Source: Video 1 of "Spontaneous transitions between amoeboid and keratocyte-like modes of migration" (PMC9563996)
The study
The authors film single adherent D. discoideum cells, measure cell outline, projected cell area and the area covered by actin waves on the ventral (substrate-attached) side, and compare these with a mathematical model of motility. Two modes of migration are known in this species: amoeboid (pseudopod-based, irregular) and fan-shaped (keratocyte-like, broad and elongated perpendicular to the direction of motion).

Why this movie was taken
It is the full recording behind the paper's first detailed single-cell example. The cells are non-axenic DdB with a knockout of axeB, which encodes the RasGAP NF1, so Ras activity is increased. They were starved for some hours to start development, then imaged on a glass-bottom dish by laser scanning confocal microscopy. Green is Lifeact-GFP, a marker for filamentous actin. Single panel; several cells may be in the field, and the frames do not label which is the analysed one. One frame every 4 s, about 29 min; the printed clock reads minutes:seconds. Scale bar 10 µm.

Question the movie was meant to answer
How do the shape, movement and F-actin distribution of an individual cell behave over time, and how do they relate to the known modes of migration?

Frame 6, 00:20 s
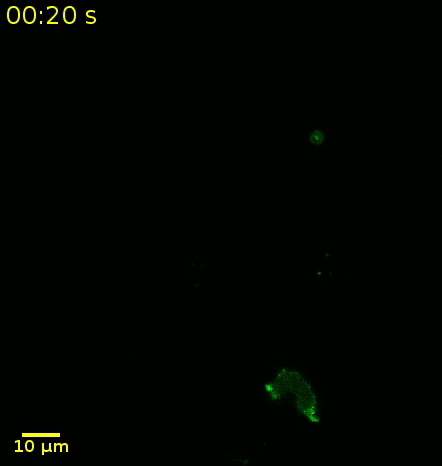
The system is a single Dictyostelium amoeba crawling on glass, driven by the actin cortex at its membrane. In this species, patches of active Ras and PIP3 are known to recruit Arp2/3-dependent actin assembly, which pushes the edge outward, while myosin II contracts the rear and sides. The same excitable network can also spread across the ventral membrane as actin waves. NF1 normally switches Ras off, so without it Ras patches should be larger and longer lived. The experiment asks whether that lets actin stay in small, shifting pseudopods (amoeboid) or organise into one broad, stable front (fan-shaped), and whether a cell keeps to one mode.

At the start, the large cell looks amoeboid rather than fan-like. Its body is bent into an arc about 20 µm long, and Lifeact-GFP concentrates at its two ends, with only faint, speckled F-actin along the ventral surface between them. No large actin wave covers the underside. The two actin-rich ends are probably competing protrusions, though one could be a retracting tail; a single frame cannot show which way the cell is moving. The small round profile, under 4 µm across, may be a second cell barely touching the glass, or a fragment.

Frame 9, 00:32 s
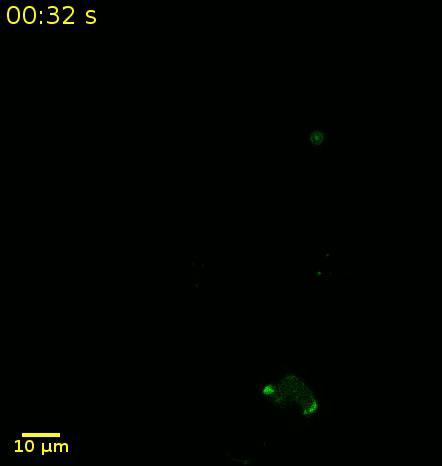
The amoeba keeps two separate sites of actin assembly and reshuffles each within seconds, which still fits amoeboid behaviour. At one end, Lifeact-GFP gathers from a small spot into a compact knob about 3 µm wide, while a weaker lobe beside it fades. The knob's edge advances by less than 1 µm, so F-actin is accumulating there faster than the membrane moves. This is probably a young pseudopod winning over its neighbour, perhaps because the two share limited actin regulators. The dim neck behind it suggests that part of the cell sits slightly off the glass.

The opposite end first loses its pointed tip, which dims and withdraws by 1–2 µm, and F-actin then brightens as a short crescent around the blunted end. Renewed polymerisation there would make it a rival front, but contraction of a tail could also concentrate F-actin, so the question stays open. The convex side also draws in and loses its small actin spike. The underside still carries only sparse speckles and no actin wave.

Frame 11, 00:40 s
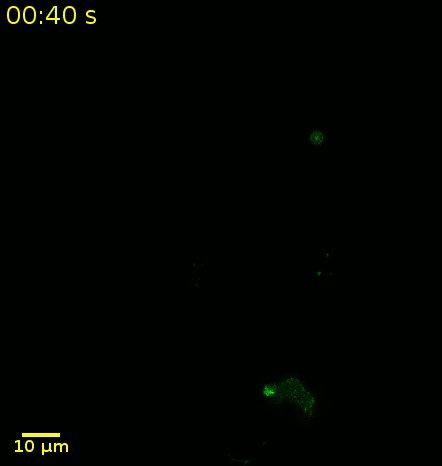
The amoeba now has one dominant actin site instead of two. The F-actin crescent around the blunted end mostly disassembles within 4 s and is down to a few specks by 8 s, while that end narrows and its outer edge draws in by just under 1 µm. Such a short life suits a brief burst of polymerisation that failed to become a stable pseudopod. In Dictyostelium, cofilin, coronin and Aip1 are known to help clear actin networks within seconds. A retracting tail remains possible, and some of the loss could be this end lifting out of the confocal plane.

The opposite knob keeps its F-actin, but its even fill breaks into brighter clumps, probably as filaments turn over locally. Its tip has not advanced, so the network is not yet producing net protrusion there. The dim neck behind it fills in slightly, perhaps as that region settles closer to the glass. The cell is now polarised in actin but hardly moving, with no ventral wave or broad front.

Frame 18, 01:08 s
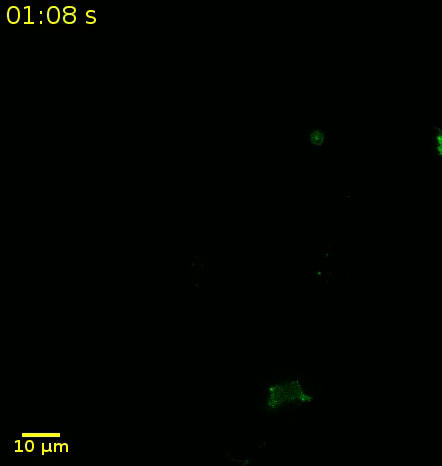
The amoeba loses its dominant actin site and pulls itself into a compact, four-cornered shape, so its brief polarity did not become a lasting front. The F-actin knob first condenses, then shifts about 3 µm sideways toward the concave side while the neck behind it fills in. By 01:00 it is broad, but over the next 8 s it breaks down to a few spots along a blunt edge. Sideways spread of an excitable Ras/actin patch, leaving refractory membrane behind, would explain this drift. A ring-like outline at 00:44 also permits a macropinocytic cup, which loss of NF1 is known to enlarge.

The opposite end pushes out a rounded bulb under 3 µm wide at 00:48, which shrinks to a dot and is gone by 01:00. Nearby, a narrow actin-rich point forms, so the knob's apparent win was temporary. The underside still shows no large wave. From about 01:00, a second cell enters at the field's edge, its visible margin rich in F-actin.

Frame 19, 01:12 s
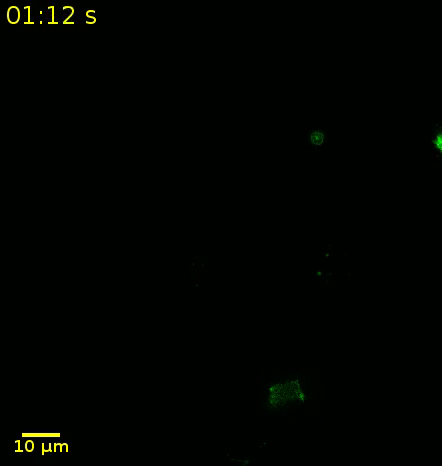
The amoeba withdraws its last distinct projection and is left with no clear front. The narrow actin-rich point pulls in by about 2 µm within 4 s, leaving a dimmer spot at a blunt corner, and the F-actin spots along the opposite edge also weaken. The cell's footprint on the glass is now a nearly rectangular patch about 9 µm long, evenly speckled with F-actin. Rapid filament disassembly plus myosin II contraction could explain the retraction, though the tip may partly have lifted out of the confocal plane. The cell is probably between protrusive bursts. It shows neither a ventral wave nor a fan-shaped front.

The second cell, at the field's edge, is more active: its F-actin-rich margin pushes a blunt point about 1 µm farther into view, suggesting local actin-driven protrusion. The small round profile barely changes, keeping a rim of F-actin puncta around a central spot, so whatever touches the glass there is not spreading or crawling.

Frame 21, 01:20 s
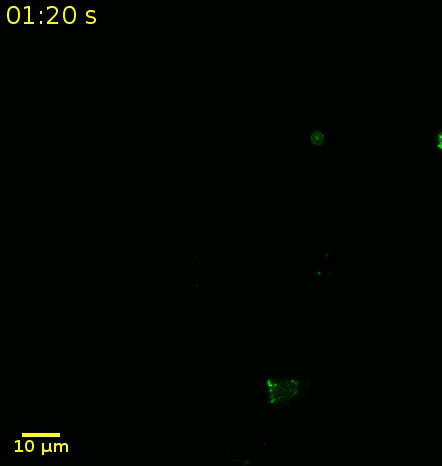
The amoeba starts to repolarise: it rebuilds F-actin along one edge while withdrawing the opposite one. The receding side loses its remaining corner by 01:16 and, by 01:20, has drawn in by about 1.5 µm, leaving faint speckles beyond it that could be retraction fibres or membrane lifting off the glass. The far edge moves out by only about 0.5 µm, but by 01:20 Lifeact-GFP brightens there in discrete spots, strongest at its two corners. Renewed Ras-driven Arp2/3 assembly could produce this, with myosin II pulling in the other side. The spots could instead be actin foci at adhesion sites, so this is a candidate front rather than an established one. A weaker spot at another corner also suggests that polarity is incomplete. The underside still lacks an actin wave.

The second cell pulls its blunt point back by about 1 µm, leaving F-actin puncta along its visible margin, so that protrusion was short-lived. The small round profile remains in place.

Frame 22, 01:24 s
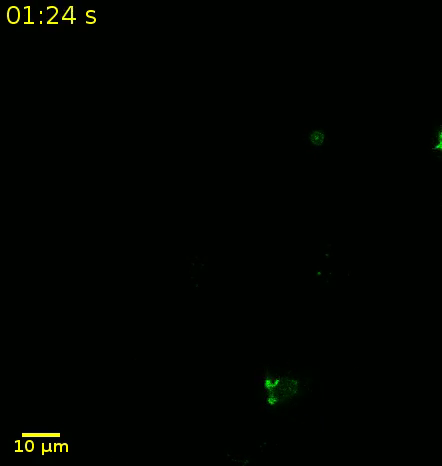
The amoeba strengthens its new front within 4 s, but splits it into two separate sites of actin assembly. At one corner, the scattered spots join into a bright U-shaped band nearly 4 µm across. At the other, F-actin fills a knob about 2.5 µm wide, while the edge between them stays weak and slightly indented. This rapid growth favours new Arp2/3-driven networks over the adhesion foci suggested earlier. The weak spot at the opposite side fades, so polarity sharpens, but that side does not retract further and the front gains only about 0.5 µm.

Two Ras patches probably each drive a pseudopod, as in amoeboid cells, rather than merging into a fan-like front. The U, open toward the cell's outside, could also be a macropinocytic cup seen in cross-section. The underside still carries no actin wave.

The second cell protrudes again, its bright margin pushing a narrow point about 1 µm farther into view.

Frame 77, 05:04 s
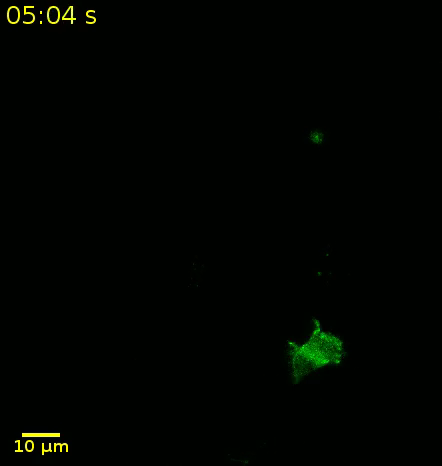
The amoeba switches from small, scattered protrusions to actin assembly across much of its underside: its first large ventral actin wave. The wave grows out of one of the two rival sites of 01:24. The broader site flares into a pseudopod and fades by about 01:48, while the knob persists, widens from 01:40 and by 02:00 is a patch 6–7 µm wide with a brighter rim and dark hollows. By about 02:48, F-actin covers nearly the whole footprint, which reaches about 16 by 13 µm by 03:12. Without NF1, Ras/PIP3 activity probably spreads farther before inhibition stops it, and Arp2/3-driven assembly pushes the edge outward when the wave reaches it. Closer settling onto the glass could add to the apparent spreading.

The cell barely translocates until about 03:12, then moves roughly 15 µm in under two minutes, as the covered region becomes asymmetric. At 03:52 it trails a dim neck with an actin-rich knob, probably a contracting tail. By 05:04 F-actin is thinner, with a band across the mid-body, a dim rear corner and narrow spikes that may be retraction fibres.

The winning site therefore seeded the wave but did not set the lasting direction, since the cell travels roughly the opposite way. It is wave-driven now, but not yet a stable fan.

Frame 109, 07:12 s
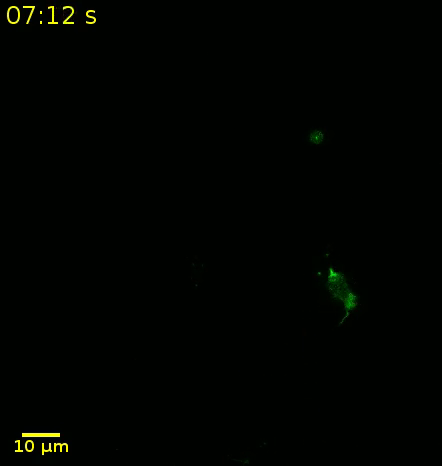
The amoeba keeps its first ventral wave going, travels on it and then loses it, returning to small, separate actin sites. By 05:24, F-actin fills a rounded footprint about 14 µm across and the dim corner has gone. F-actin never fell below about two-thirds of the footprint, so this is the same wave regaining ground, not a new one. At 05:48 the cell is longer, about 18 µm, and pointed along its coming path. Over the next 20 s its rear pulls in 8–9 µm while the front gains about 4 µm, suggesting myosin II contraction, perhaps with detachment from the glass, outpaces actin-driven protrusion.

Between about 06:08 and 06:28 the wave collapses, leaving a narrow, dimly speckled footprint, and net movement nearly stops after about 15 µm of travel. Refractory inhibition of the Ras/actin network probably ended it. F-actin then concentrates at both ends, and by 07:12 one end trails a thin process, probably a retraction fibre.

Here a large wave accompanies spreading and travel, but the cell elongates along its path, unlike a fan, and ends up amoeboid.

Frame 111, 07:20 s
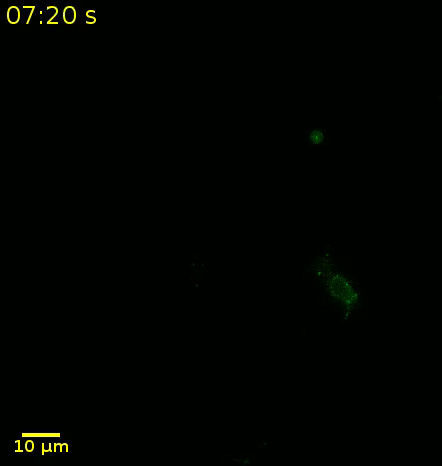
The amoeba shuts down both of its competing actin sites within 8 s, the same brief pseudopod-scale turnover seen before the ventral wave. The F-actin spike at one end is mostly gone by 07:16 and that edge draws in by 1–2 µm. The opposite knob bulges slightly sideways, then breaks into a few spots. The small round profile stays nearly as bright, so general focus loss is unlikely; rapid filament disassembly probably dominates.

Beyond the end that lost its spike, a faint, speckled lobe about 5 µm long becomes visible. This is probably raised membrane settling onto the glass, though a weakly actin-filled new protrusion is possible. The two fixed puncta beside it are not its adhesion sites: they sat on the glass from the start of the recording, when the cell was some 30 µm away, and are probably old membrane remnants or debris that the lobe is now reaching. The thin trailing process shortens by 1–2 µm and becomes beaded, fitting a retraction fibre. The amoeba has no ventral wave and no clear front.

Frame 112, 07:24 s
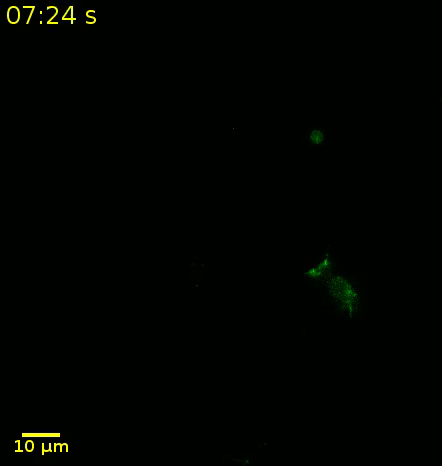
The amoeba restarts actin assembly within 4 s, now as one broad leading edge on the lobe that was faint at 07:20. Lifeact-GFP fills a band about 7 µm long and roughly 2 µm thick across the lobe, brightest toward its two ends. One end juts about 3 µm past the spot where a punctum sat. This favours a new protrusion over the raised membrane merely settling that I suggested earlier, although closer contact with the glass may add to the brightening. A Ras patch probably ignited here and recruited Arp2/3 along the distal edge; the two bright ends could later separate into rival pseudopods.

The front lies across the cell's long axis, opposite the thin process, so polarity looks clearer. The process has stopped shortening, and F-actin gathers in clumps near it, perhaps in a contracting rear. The main body has not yet advanced, and only a dim neck joins it to the front. This is a wide pseudopod, not a fan-shaped cell or a large ventral wave.

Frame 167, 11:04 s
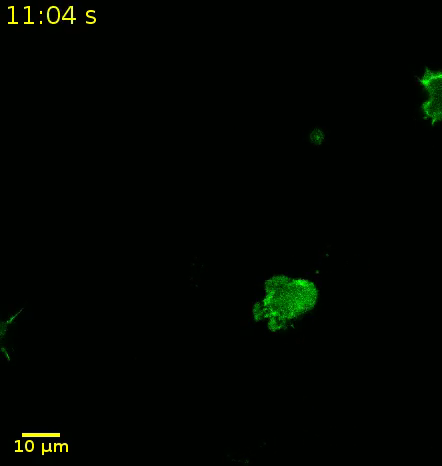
The amoeba abandons its broad pseudopod and, after a further bout of rivalry, returns to wave-driven spreading and then translocates. Within 4 s F-actin appears at the opposite end too, and by 07:48 that end holds most of it while the 07:24 front shrinks to wisps. By 08:00 the footprint is only about 9 by 6 µm, with F-actin at one end, so neither site set a lasting polarity. F-actin then builds in two lobes by 08:36 and covers nearly the whole underside, 17–19 µm long, by 09:12. The Ras/PIP3 network has probably reignited and spread to the cell's limits, though closer settling may enlarge the footprint. A transient 3 µm ring at the margin at 09:12 is probably a macropinocytic cup.

The cell moves little until 09:52, then both edges shift by 11–13 µm in 72 s, so rear retraction roughly matches frontal advance. Its leading side stays split into dimmer lobes while the trailing edge is smooth and actin-rich, and it is not broader across its path, so this is still no fan.

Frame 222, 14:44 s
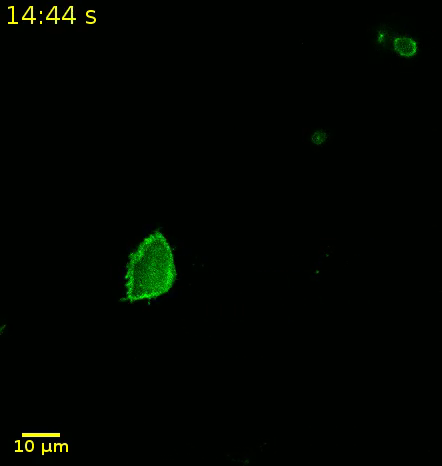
The amoeba now sustains its wave-driven state instead of collapsing after a short run, and becomes intermittently fan-like. F-actin stays extensive under the cell while it travels about 37 µm in a nearly constant direction, at roughly 11 µm/min until 14:08, then more slowly. Without NF1, Ras/PIP3 activity probably persists across the ventral membrane, with Arp2/3 assembly renewing the front as myosin II pulls in the rear.

Its shape is less stable than its direction. By 12:16 the split leading lobes have merged and the cell is broader across its path, about 19 by 12 µm. It rounds up by 12:56, lengthens along its path with a rear bulge at 13:32, then widens again to about 19 by 13 µm by 14:44. F-actin now rims the whole footprint, with a serrated front and smooth rear, perhaps marking a wave held at the cell boundary.

The neighbouring cell keeps rearranging narrow, actin-rich protrusions, then leaves a 6 µm ringed footprint, so it remains amoeboid or is partly detaching.

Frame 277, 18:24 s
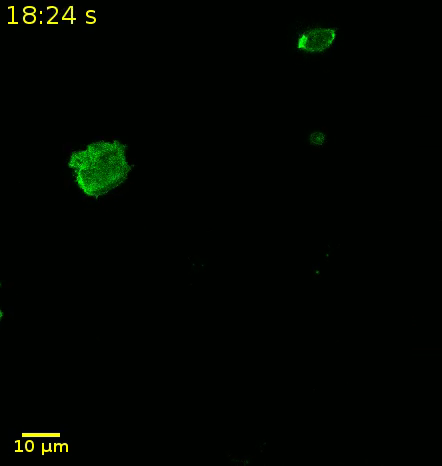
The amoeba keeps its wave-driven state going without a collapse, travelling another 30 µm or so at a fairly steady 8 µm/min while its path bends by roughly 40°. F-actin stays extensive beneath it, with a smooth, convex rear and a ragged front that breaks into lobes at 15:20 and 17:12, then fills in again. The wave is probably pinned near the cell boundary, with Ras/Arp2/3 activity renewing the front in patches while rear contraction keeps pace; uneven patch strength could explain the turn. Some small scalloped lobes could instead be macropinocytic cups.

Shape again fluctuates more than movement: the cell is rounded at 15:56, broader across its path at 17:48 (about 16 by 11 µm), then rounded at 18:24. It is persistent but only intermittently fan-like.

The neighbouring cell was not detaching for good: it re-spreads by 15:20 and crawls about 23 µm, elongated along its path, with pseudopods that fork at 17:48 and then resolve into one bright front. It remains amoeboid, so mutant cells in the same dish can occupy different modes.

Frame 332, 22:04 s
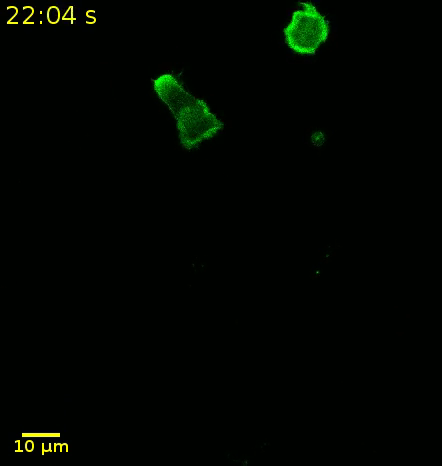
The amoeba keeps travelling but swings its heading by about 140°, and its wave-driven polarity starts to come apart. It covers nearly 40 µm of path for about 27 µm of net displacement, with no long pause. From 19:00 F-actin thins in the middle of the underside and concentrates at the margin, forming a nearly complete ring around a round footprint about 15 µm across at 20:16. The Ras/PIP3 network probably now persists mainly at the boundary, so a shift in its strongest sector could redirect the cell.

After 21:28 the amoeba stretches along its path to about 20 µm. A wider, actin-rimmed front, about 11 µm across, advances ahead of a narrow rear with a bright cap. This is the opposite of fan geometry. The cap may be a contracting tail, or a rival pseudopod pulling backward.

The neighbouring cell gives up its narrow pseudopods and, by 21:28, spreads F-actin under a rounded footprint, about 12 µm across and strongly rimmed at 22:04, while barely translocating. It has probably ignited its own ventral wave, so its amoeboid mode was not fixed either.

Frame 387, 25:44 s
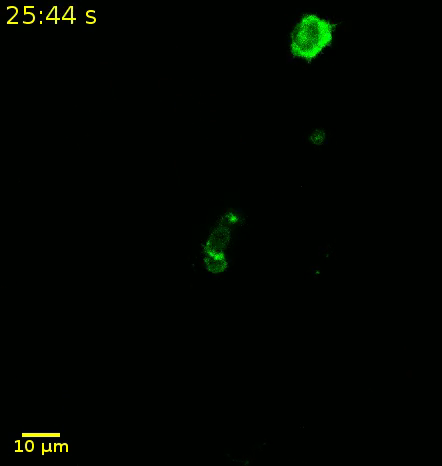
The amoeba passes through a short fan-like phase, then loses its ventral wave and returns to amoeboid movement. By 22:40 the bright rear has pulled in about 10 µm while the front gained 3–4 µm, so the cap was a contracting tail, not a rival pseudopod. At 23:16 the cell is broader across its path, about 19 by 12 µm, with a smooth rear and ragged front, and stays so for about a minute. By 23:52 the F-actin rim has pulled away from the rear membrane, leaving a dim strip. In some fan-shaped Dictyostelium the actin ring sits slightly ahead of the rear membrane, with a myosin II band between them (PMC8666840), so the strip alone could still be fan organisation. Here it comes just before breakdown, so Ras/PIP3 activity may already be retreating. The footprint then shrinks to a spiky remnant with likely retraction fibres by 25:08. A separate F-actin patch about 12 µm away is probably a pseudopod touching down, joined by a body held off the glass, because by 25:44 a narrow, 16 µm cell spans that site, with actin in a band and small lobes.

The neighbouring cell keeps its strongly rimmed footprint but shifts only about 2 µm: extensive F-actin alone, without front–rear asymmetry, does not drive travel.

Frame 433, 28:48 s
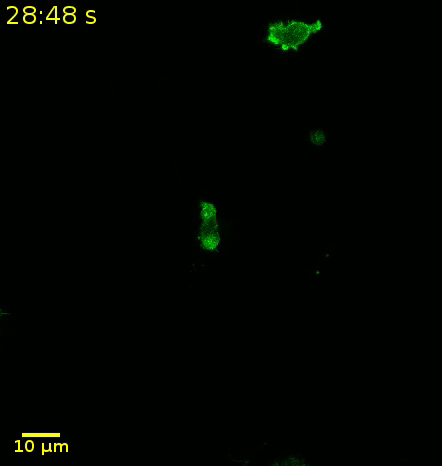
The amoeba's return to amoeboid behaviour proves brief: it ignites another ventral wave, which collapses within about two minutes. At 26:16 F-actin is confined to one lobe around a dark hollow, probably a macropinocytic cup. That lobe fills and spreads, and by 26:56 F-actin covers nearly the whole underside, which is about 18 by 14 µm with spiky margins at 27:16. By 27:48 it has withdrawn to one half, leaving a thinly rimmed, tapering region. That region pulls in by 28:16, leaving likely retraction fibres, and a narrow, 12 µm cell remains with F-actin at both ends.

Unlike the earlier waves, this one yields only about 5 µm of net displacement. Ras/PIP3 activity probably spread too evenly to set a front, and retracted before its asymmetry could drive travel. Fan-like migration is thus one transient state of this excitable cell, not a fixed mode.

The neighbouring cell's rimmed state is not continuous either. From about 26:20 its F-actin shifts to one side, leaving only a thin rim opposite, and it moves about 6 µm, partly leaving the field; at 27:04–27:12 it draws out a spiky process. The rim re-forms by 27:20, then the cell narrows from 28:16 to about 14 by 7 µm with small actin-rich lobes and one pointed protrusion, so its wave-like state is probably breaking up again.

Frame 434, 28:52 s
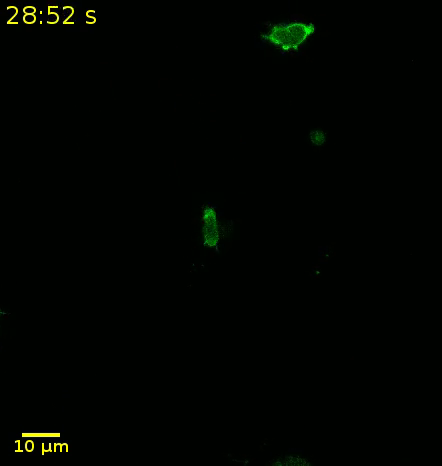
The amoeba lets both of its actin-rich ends decay together and contracts, so after the last wave it still has no front. Within 4 s the F-actin filling one end thins to a weak, speckled rim and a small fringe, and the other end keeps only a small bright patch. Each end draws in by about 1 µm, and the cell shortens to about 10–11 µm and narrows. Two thin spikes at the weaker end are probably retraction fibres. The small round profile stays about as bright, so filament disassembly with myosin II contraction is likelier than focus loss. A very faint speckled area about 4 µm wide beside the mid-body may be raised membrane nearing the glass, rather than an established pseudopod.

The neighbouring cell swaps protrusions: its point withdraws about 2 µm while a narrow process extends 1–2 µm from the opposite end. F-actin now concentrates in a thin margin and an oval outline around a dimmer interior, supporting the breakup of its wave-like state and renewed amoeboid behaviour.

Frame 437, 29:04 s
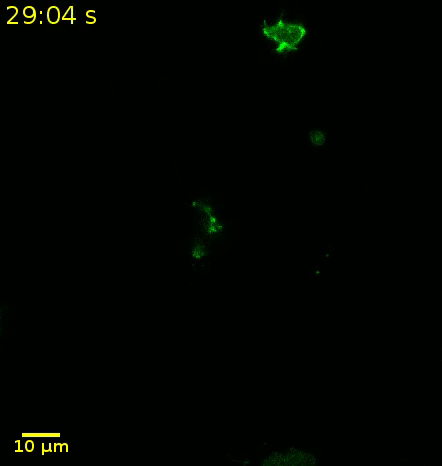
The amoeba peels much of its underside off the glass, then re-attaches through separate pseudopod-like contacts, continuing its amoeboid phase. The faint side lobe fills with signal by 28:56, supporting membrane settling onto the glass, while both ends withdraw. By 29:00 the footprint is only about 6–7 µm across, with faint haze beyond it. Within another 4 s it becomes an arc about 10 µm long, ending in an F-actin spot, and a separate 3 µm patch appears several micrometres away. Such fast, disconnected gains suit raised protrusions touching down better than extension along the glass, with the body probably bridging above. Partial detachment therefore probably contributed more to the 28:52 shortening than I suggested. No front or ventral wave dominates.

The neighbouring cell pulls in one end by about 2 µm and becomes rounder, with an actin-rich lobe, a side knob and a thin spike, probably filopodial, pointing different ways. Another cell at the field's edge widens its evenly speckled footprint from about 10 to 14 µm, probably by spreading.

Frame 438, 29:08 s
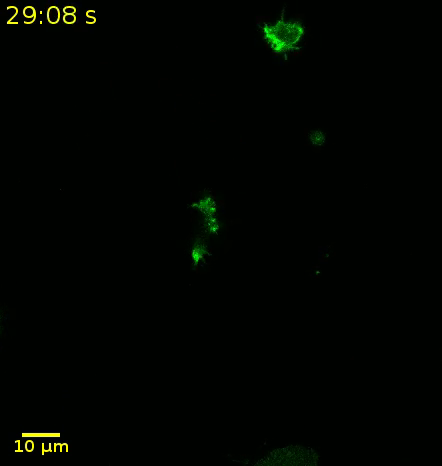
The amoeba firms up its separate footholds, assembling F-actin in both contacts at once, so its amoeboid phase continues with two rival sites and no chosen front. The half of the arc farther from the separate patch fills into a lobe about 4 µm wide with several bright foci, and its end spot now tips a thin spike, while a side projection on the other half draws in by about 1 µm. The separate patch brightens, gains about 1–2 µm at its outer edge and sprouts spikes, probably filopodia, although some could be retraction fibres. The dim gap between the contacts persists, supporting a body bridged above the glass. The round profile is unchanged, so membrane settling plus local Arp2/3 assembly, probably under two Ras patches, explains this better than a focus shift.

The neighbouring cell keeps its 10–11 µm footprint but concentrates F-actin along one margin and bears thin spikes in several directions: its cortex is polarising, perhaps toward a front, without yet producing travel. The cell at the field's edge widens its speckled footprint by about 2 µm.

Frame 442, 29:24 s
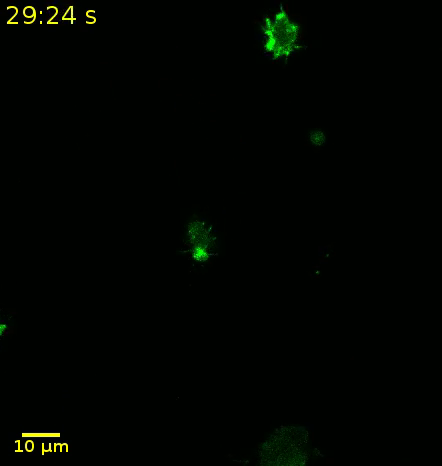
The amoeba resolves its two rival footholds into one polarised contact, by retraction more than by advance. The dim gap between them fills by 29:16 into one continuous, weakly speckled footprint, supporting the idea that the body bridged above the glass and has now settled. Both sites lose F-actin first. Then Lifeact-GFP gathers from 29:20 into a knob about 4 µm wide where the separate patch was, while the opposite end pulls in by about 6 µm, leaving an 11 µm footprint. A new Ras/Arp2/3 burst probably builds the knob as myosin II draws in the losing end. Its outer edge has not advanced, so it is only a candidate front, and contracted cortex remains possible. The thin side spikes could be filopodia or retraction fibres.

The neighbouring cell does not consolidate its polarity: F-actin appears at two opposite ends, then in several lobes around the margin, strongest on one side.

The evenly speckled cell extends about 5 µm farther into the field without an F-actin-rich edge, perhaps as membrane settles. Elsewhere at the field's edge, a small actin-rich protrusion enters view.

